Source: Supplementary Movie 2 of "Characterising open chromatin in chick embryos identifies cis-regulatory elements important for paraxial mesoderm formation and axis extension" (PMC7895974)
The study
The authors map gene expression and accessible chromatin in the paraxial mesoderm (the tissue that forms somites) along the chick body axis, pick stretches of open DNA near expressed genes as candidate regulatory elements, and test them in living embryos.

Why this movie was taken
It tests one candidate element, about 1 kb upstream of the gene MEOX1. The element was cloned in front of a minimal promoter driving the fluorescent protein Citrine, and the plasmid was electroporated into the prospective mesoderm of gastrula-stage (HH3+) chick embryos cultured outside the egg. Citrine reports where the element is active. Two views of the same embryo are side by side: left, brightfield, with fluorescence apparently overlaid in green; right, darkfield, with fluorescence in grey. Anterior is left, posterior right. Methods for the live imaging: wide-field microscope, one image every 6 min for 20–24 h, most embryos reaching HH10–11. No clock or scale bar is visible in the frames seen.

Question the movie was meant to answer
Does this DNA element drive Citrine in the developing embryo, and if so when and where?

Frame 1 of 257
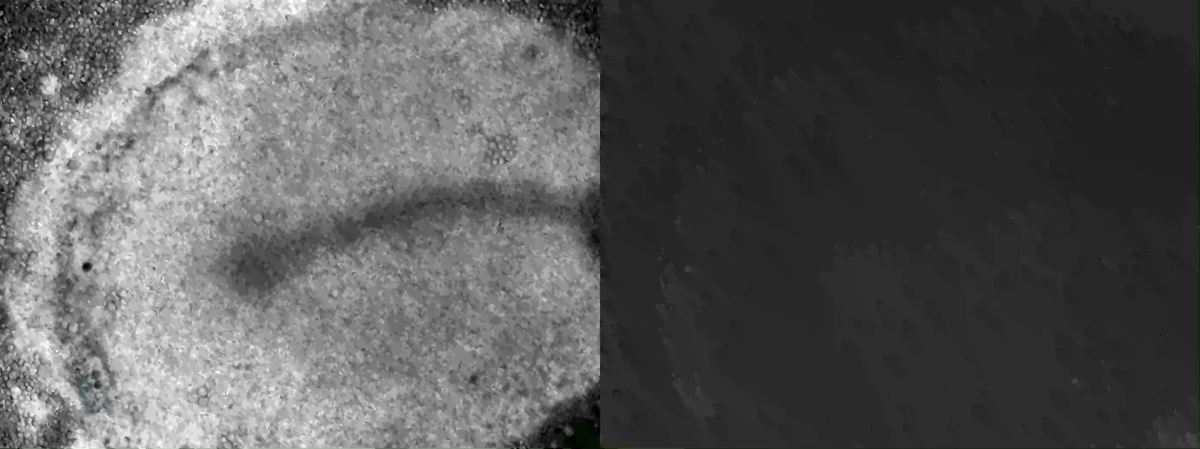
The embryo is a flat gastrula, and its epiblast cells are feeding into the primitive streak, where they lose their epithelial ties and move inward to become mesoderm and endoderm. The streak stands out as a dense band because cells pile up there, and it ends anteriorly in a thicker knob, the forming Hensen's node. No head process, neural fold or somite lies ahead of it, which fits HH3+ to about HH4. The thin area pellucida surrounds the streak, bounded by the yolky area opaca; the darker crescent along the anterior border is probably the germinal crescent, where displaced hypoblast collects.

From other work, cells leaving the anterior streak beside the node become paraxial mesoderm, which later segments into somites, and MEOX1 is a transcription factor of that tissue, needed for somite patterning. The electroporated cells carry the upstream element with a minimal promoter, so Citrine should accumulate only where their own transcription factors activate it, after a delay for transcription, translation and fluorophore maturation.

At present the element appears silent: neither streak, node nor flanking tissue shows Citrine above background. The faint signal at the anterior margin is probably yolk autofluorescence or debris. Silence alone cannot show which cells took up plasmid.

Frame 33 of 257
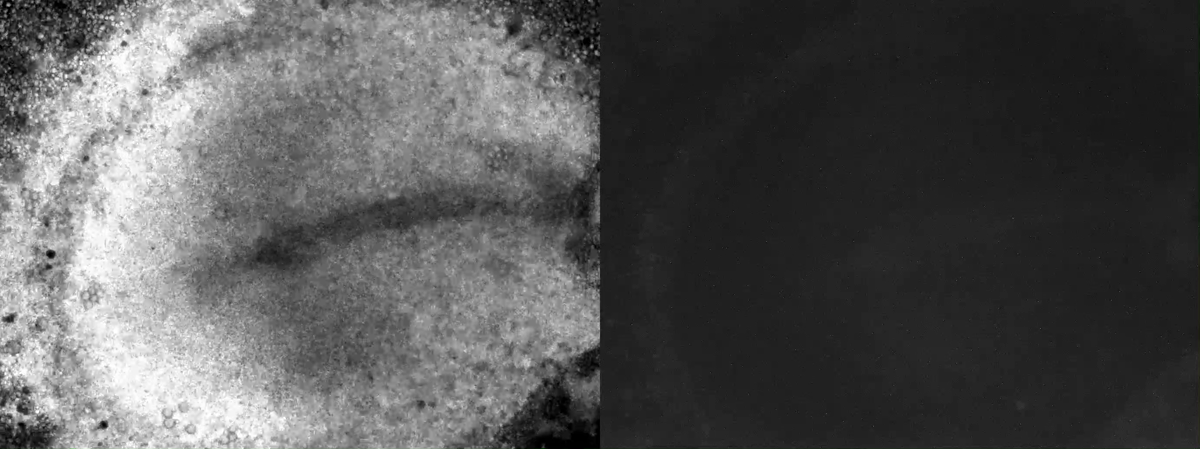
The embryo is passing from streak formation to laying down its axis, reaching about HH4+ to HH5 after roughly three hours at the stated interval. The broad knob at the streak's tip has resolved into a compact node, and a fainter midline strand now projects ahead of it. This is probably the head process, made by node-derived cells moving forward as prechordal and notochordal mesendoderm. The node itself lies only slightly farther back, so regression has barely begun.

Tissue on both sides of the node has gradually grown denser, leaving a pale anterior crescent. Mesoderm spreading from the streak and ectoderm thickening into neural plate could both contribute; brightfield cannot separate them. The anterior border also moves outward as the area pellucida expands.

Citrine remains at background even though prospective mesoderm has probably been leaving the streak. Ingression alone may therefore not activate the element, although reporter delay or weak expression could also explain this. The faint glow along the anterior border persists at the same low level and shifts outward with the border, as yolk autofluorescence would; it does not accumulate as a reporter response should.

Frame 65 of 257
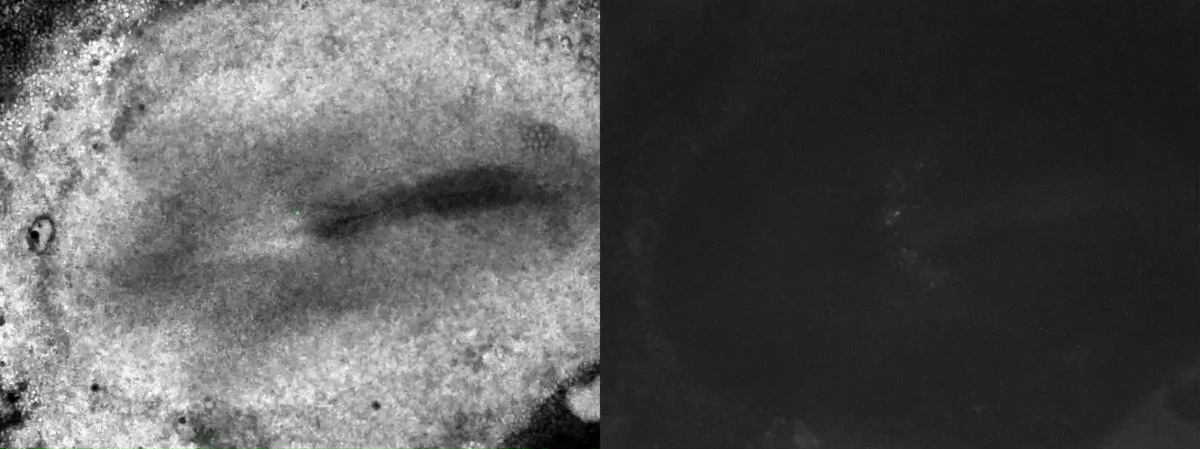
The element has switched on: Citrine first rises weakly above background late in this interval, then becomes a sparse patch of cells on both sides of the midline, level with the node's front edge and just ahead of it. No segmented somites are visible, so activity begins before overt segmentation. The position fits early paraxial mesoderm, probably cells that left the anterior streak hours ago and have since acquired the factors the element needs. The patchiness probably reflects mosaic plasmid uptake. Because Citrine lags transcription, the element must have become active earlier than the signal suggests.

Meanwhile Hensen's node has begun regressing, barely moving at first and then steadily faster, leaving a pale midline strip in its wake where axial tissue is presumably being laid down. Dense tissue beside and ahead of this strip now reaches farther forward, probably the thickening neural plate with mesoderm beneath. The streak stays Citrine-negative, supporting activation after ingression, although reporter delay or uneven uptake remains possible.

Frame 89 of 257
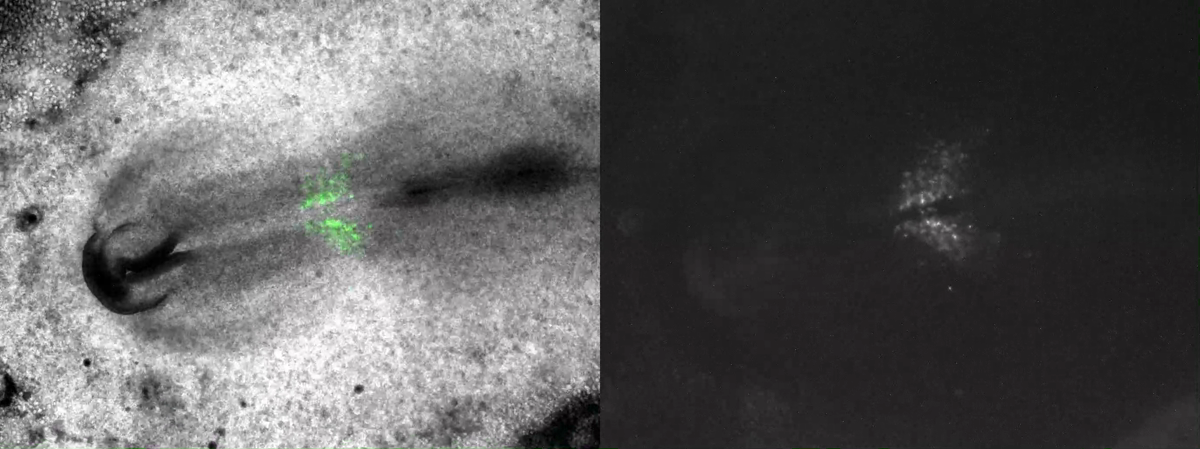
The element's activity is strengthening and spreading across more cells. The sparse patch has steadily become two dense fields of Citrine-positive cells, brightest beside the midline and fainter laterally, with a dark gap where the notochord and overlying neural midline should lie. This fits paraxial mesoderm. Both added cells and accumulating Citrine could contribute. The fields stay nearly in place while Hensen's node retreats, so cells once level with its front now lie well anterior to it. The tissue immediately around the node and the streak remain silent, further supporting activation as mesoderm matures after ingression. No somite boundaries are visible, but the first somites may form here.

Meanwhile the head is forming. Ridges first thicken on either side of the anterior midline, probably neural folds, then a crescent deepens around their front as the head fold lifts the embryo from the blastoderm, placing it at about HH6. This head tissue shows no clear Citrine, though its plasmid uptake is unknown.

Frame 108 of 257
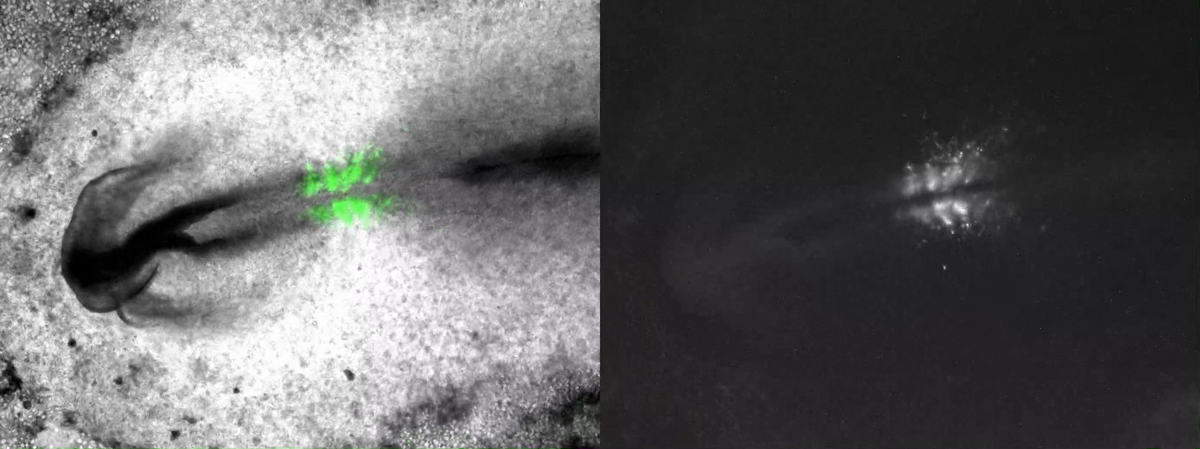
The Citrine-positive paraxial mesoderm is being drawn toward the midline while it begins to segment. Its two fields start out splayed apart posteriorly, then steadily become narrower, longer strips running nearly parallel to the axis. This fits convergence and extension, though newly Citrine-positive cells at the posterior edge could also add length. The strips brighten as reporter accumulates, and Citrine increasingly gathers into short transverse blocks with dimmer gaps. Brightfield shows the tissue itself condensing into dense blocks with the first pale clefts between them, so these are the first somites forming, at about HH7 to HH8−, and not only patchy plasmid uptake.

Outside the strips, scattered single Citrine-positive cells appear on both flanks during this interval. They lie where lateral or intermediate mesoderm would be, but could also belong to another layer.

Hensen's node regresses faster than the Citrine domain extends, so the silent stretch between them lengthens. Activation therefore still lags node passage, as expected if the element responds to mesoderm maturation.

In the head, the neural folds thicken and their dark ridges progressively extend back toward the Citrine-positive region, while the head fold pushes forward. Head tissue still shows no clear Citrine, only a faint haze that is probably autofluorescence or scattered light.

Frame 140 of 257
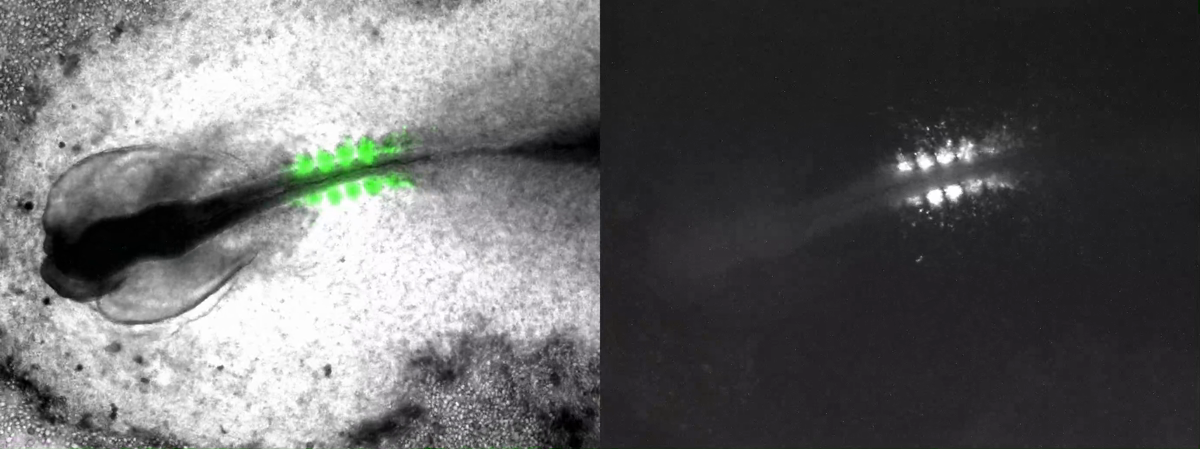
Citrine-positive paraxial mesoderm is resolving into somites. The ragged transverse blocks gradually compact and separate into rounded pairs matched across the midline, and brightfield shows pale clefts between the same blocks. About five pairs are now distinct with a sixth forming, which fits HH8 to HH8+. From other work, somite cells epithelialise as fissures form. Citrine brightens within the blocks, so the element probably remains active after segmentation, although stable reporter and cell packing could contribute.

Dimmer, scattered Citrine-positive cells trail behind the last block, showing activity in still-unsegmented mesoderm. The node and streak keep retreating, without signal. Several dozen separate positive cells now flank the somites on both sides. Their position suggests lateral or intermediate mesoderm, so the signal may not be confined to somites, but their identity is unclear.

In the head, the neural folds close together quickly at first, turning an open V into a single thick band, then draw together progressively toward the somites. Whether they have fused is unclear. The rounded, clearer pouches expanding beside the head are probably amniocardiac vesicles. Head tissue still lacks clear Citrine.

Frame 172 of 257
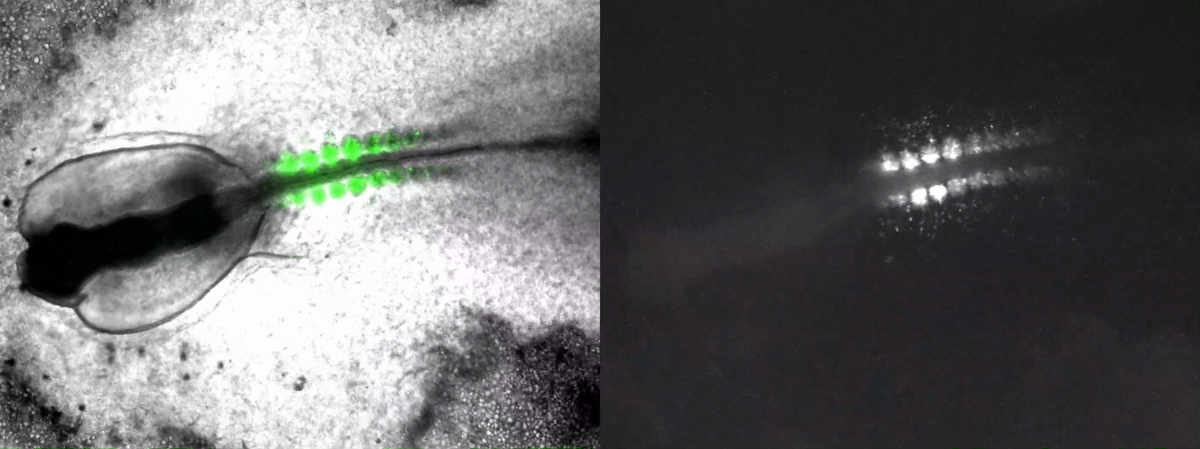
The paraxial mesoderm is adding somites posteriorly while older segments keep their Citrine. The four brightest pairs keep their shape and register as the body elongates. Behind them, formerly scattered Citrine-positive cells gradually gather into dimmer blocks. Brightfield shows about eight pairs in all, with a ninth forming, which fits HH9 to HH9+. Three new pairs in about three hours is roughly 65 minutes each, with an error of one pair. Other work finds about 75 minutes for the first five somites and about 90 afterwards (PMC11025740), so this embryo segments at a normal to brisk pace. Newer blocks may be dimmer because Citrine has had less time to accumulate, because fewer plasmid-bearing cells reached them, or because the element is weaker there. Uneven brightness among the older somites, in the same positions throughout, favours mosaic uptake as one cause.

A faint Citrine tail reaches the somite now forming but hardly beyond, so segmentation is catching up with the labelled domain. The retreating node and streak, now nearing the edge of view, remain silent.

The head pushes forward steadily. Its neural tissue thickens into a blunt-ended mass that broadens anteriorly, perhaps as optic vesicles begin to bulge. The presumed amniocardiac vesicles expand back to just ahead of the first somites. Neither shows clear Citrine.

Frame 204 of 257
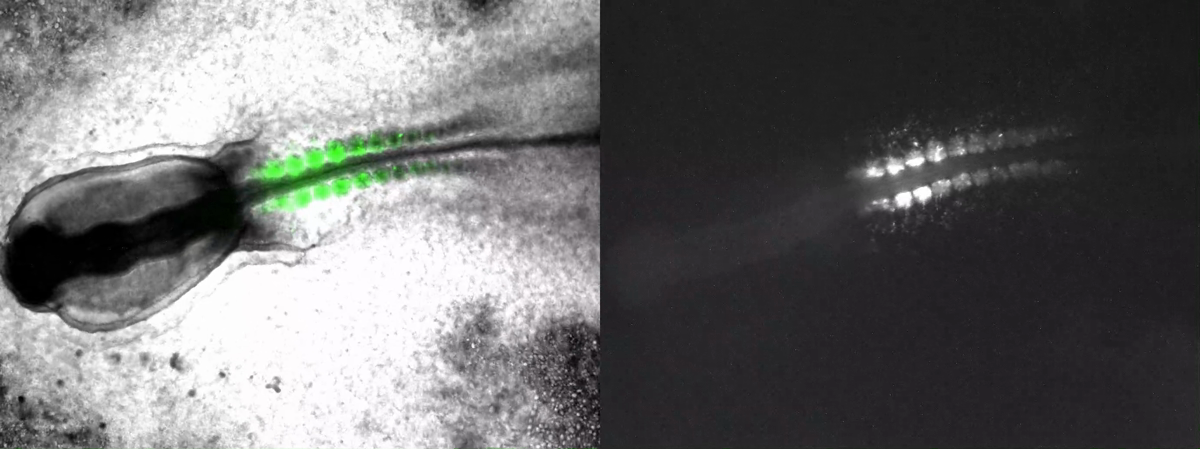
The embryo keeps adding somites, but the newest ones now carry little Citrine. Brightfield shows about ten or eleven pairs (about HH10), two or three more than three hours earlier, roughly 65 to 95 minutes per pair. The first somites shift forward with the elongating body. The faint Citrine tail ends among the newest segments, and the unsegmented mesoderm behind them shows no detectable signal, whereas earlier the labelled domain led segmentation. Somites five to seven hold steady at about half to a quarter of the signal in the brightest pairs, with little further rise over three hours, so reporter delay alone explains their dimness poorly. Fewer plasmid copies or weaker activity there is more likely.

The scattered positive cells lateral to the somites, until now nearly constant in distance, start to move toward the midline on both sides.

In the head, the brain's front end rounds out and bulges sideways early on, probably optic vesicles, then changes slowly. Inside the flanking pouches a denser layer spreads outward from the brain, possibly foregut or heart-forming tissue; this view cannot say which. Folds flare beside the first somites, perhaps near the foregut opening. None of these shows clear Citrine.

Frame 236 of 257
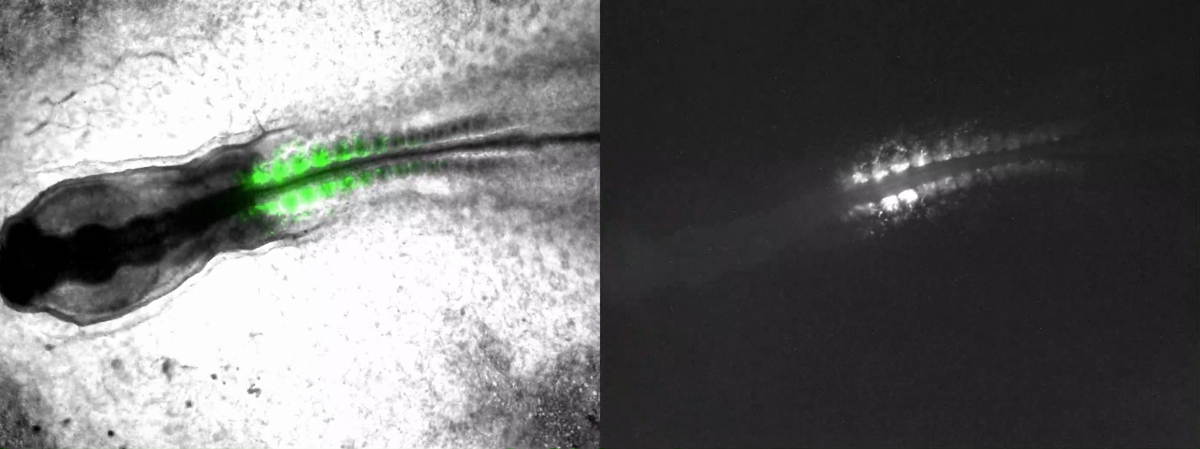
The oldest somites are beginning to lose their compact form while new ones are added behind. The foremost Citrine-positive blocks gradually turn ragged, though two on one side stay compact. In other chick work the first somites start dispersing around HH10, as epithelial cells become mesenchymal, and that may be starting here. The bright specks beside them are not evidence of it: these cells were already present laterally and move steadily inward, closing on the somites from both sides. This fits the flanking tissue folding toward the midline as the body narrows. Persistent Citrine in the somites could be ongoing element activity or inherited stable protein.

Brightfield shows about thirteen pairs, near HH11, and the new segments are shorter along the axis than the first ones. Citrine fades to almost nothing over the last two or three pairs, so segmentation has overtaken the labelled domain.

The head changes faster. The pouches beside the brain narrow from behind and dense tissue fills the region just ahead of the somites, probably as the foregut lengthens and heart-forming tissue converges. The brain gains bulges and constrictions, consistent with early vesicles. Laterally, the thin blastoderm becomes mottled, perhaps blood islands or a vascular plexus. These tissues show no clear Citrine.

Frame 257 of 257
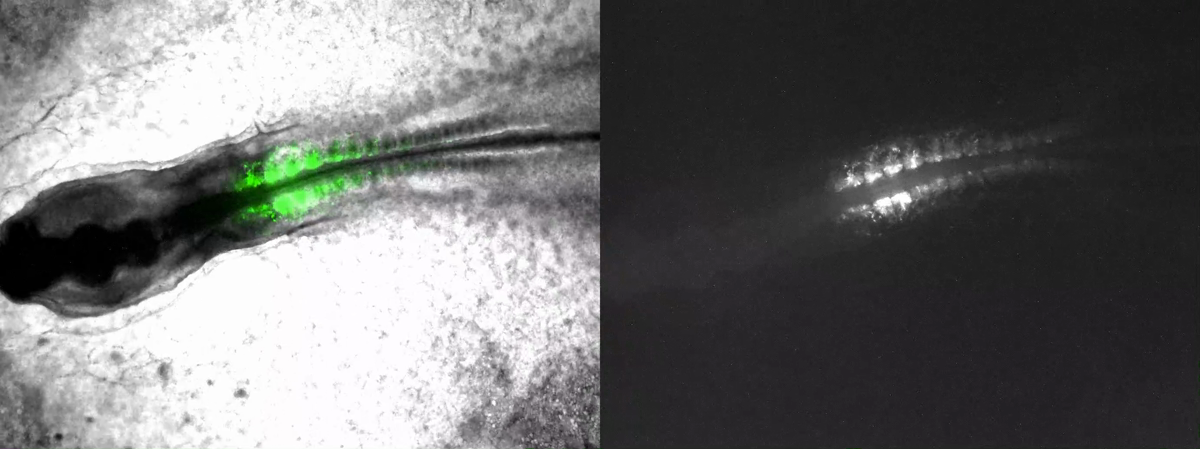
The older somites continue to loosen while the brain partitions. The foremost Citrine-positive blocks become more ragged, and the two that had stayed compact now blur together and fray too. This supports partial dispersal, but brightfield still shows boundaries between the foremost somites on one side. The broader lateral signal comes at least partly from separately labelled cells that have moved in against the somites. Farther back, about one more pair forms, making roughly fourteen (about HH11). The faint Citrine advances with it by about one segment but stays barely above background there, either because few plasmid-bearing cells remain or because the element is weaker at this level.

The brain's bulges round out and the constrictions between them deepen gradually, consistent with developing vesicles. The pouches beside it keep narrowing and darkening. A heart cannot be identified.

Overall, the element drives Citrine in paraxial mesoderm after ingression and before overt segmentation, and signal persists through somite formation. Scattered lateral cells also carry it. Node and streak, while in view, and head lack clear Citrine, but without a visible uptake marker or promoter-only control, this movie alone cannot prove strict specificity, and stable Citrine hides when activity ends.

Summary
Epiblast cells ingress through the primitive streak, and some become paraxial mesoderm, which segments into somites. Times assume 6 min per frame and are nominal, since no clock is visible. At 0 h the embryo is a gastrula (HH3+ to HH4) without detectable Citrine. The first positive cells appear at about 5.7 h, and by 6.4 h, as Hensen's node begins regressing, scattered cells on both sides of the midline, at and just ahead of the node, are Citrine-positive. By 8.8 h they form two fields, which narrow and lengthen into strips by 10.7 h as the first clefts form. About five somite pairs are distinct at 13.9 h, eight at 17.1 h, ten or eleven at 20.3 h and fourteen at 25.6 h (about HH11). That averages nearly 80 minutes per pair, between the reported 75 minutes for the first five chick somites and 90 for later ones (PMC11025740). Meanwhile the head fold rises, the neural folds draw together and the brain develops bulges and constrictions. Citrine is brightest in the first four pairs and fades to nearly nothing in the newest; by the end the oldest labelled somites look ragged, possibly as they disperse. Node and streak, while in view, and head show no clear signal.

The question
Yes, Citrine appears, in cells whose position and later segmentation identify most of them as paraxial mesoderm; several dozen scattered cells lateral to the somites are also positive. Signal is absent in frame 1, first detectable around frame 58 (5.7 h) and clear by frame 65, before visible somites, and becomes paired somite blocks by frame 140, when it also extends into unsegmented mesoderm. It persists in older somites in frames 204 and 257, but by then the faint tail ends among the newest somites and the unsegmented mesoderm shows no detectable signal. The movie answers when and where Citrine appears clearly, but element activity only partly. Reporter delay puts true onset earlier than the first signal, and stable Citrine hides any shutdown. Without a visible uptake marker or minimal-promoter control, one embryo cannot establish strict specificity or that the element itself causes expression. The study's companion movie of a TCF15 element is not a negative control, but there Citrine is visible by about 2.4 h, around head-process formation, so this reporter can be seen earlier than it is here.

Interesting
First, the Citrine domain lags the regressing node, and the silent gap widens (frames 65–140). Mesoderm may need to mature, perhaps as posterior FGF/Wnt signalling falls, before activating the element. The lag is clear; the cause is a guess. Live nascent-RNA imaging, with FGF or Wnt perturbation, could test it.

Second, newer somites stay dimmer than the first four pairs, and each levels off low: the fifth and sixth barely change from frame 172 to 257. Reporter delay therefore explains the gradient poorly; fewer plasmid copies or weaker axial-level activity remain. In the TCF15 movie somites stay bright much farther back, so the reporter itself is not the limit, though that embryo also carries labelled cells farther back. I am confident of the gradient, not its cause. A co-electroporated ubiquitous reporter or genomic integration would separate them.

Third, the foremost blocks fray by frame 257, which could be the start of somite dispersal. The signal beside them, however, comes at least partly from cells that were already lateral at frame 108 and moved inward after about frame 180, so it should not be read as cells leaving the somites. Confidence is good for the inward movement and low to moderate for dispersal. Single-cell tracking and sections stained for somite and lateral mesoderm markers would identify these cells; a destabilised reporter would show whether the element is still active.

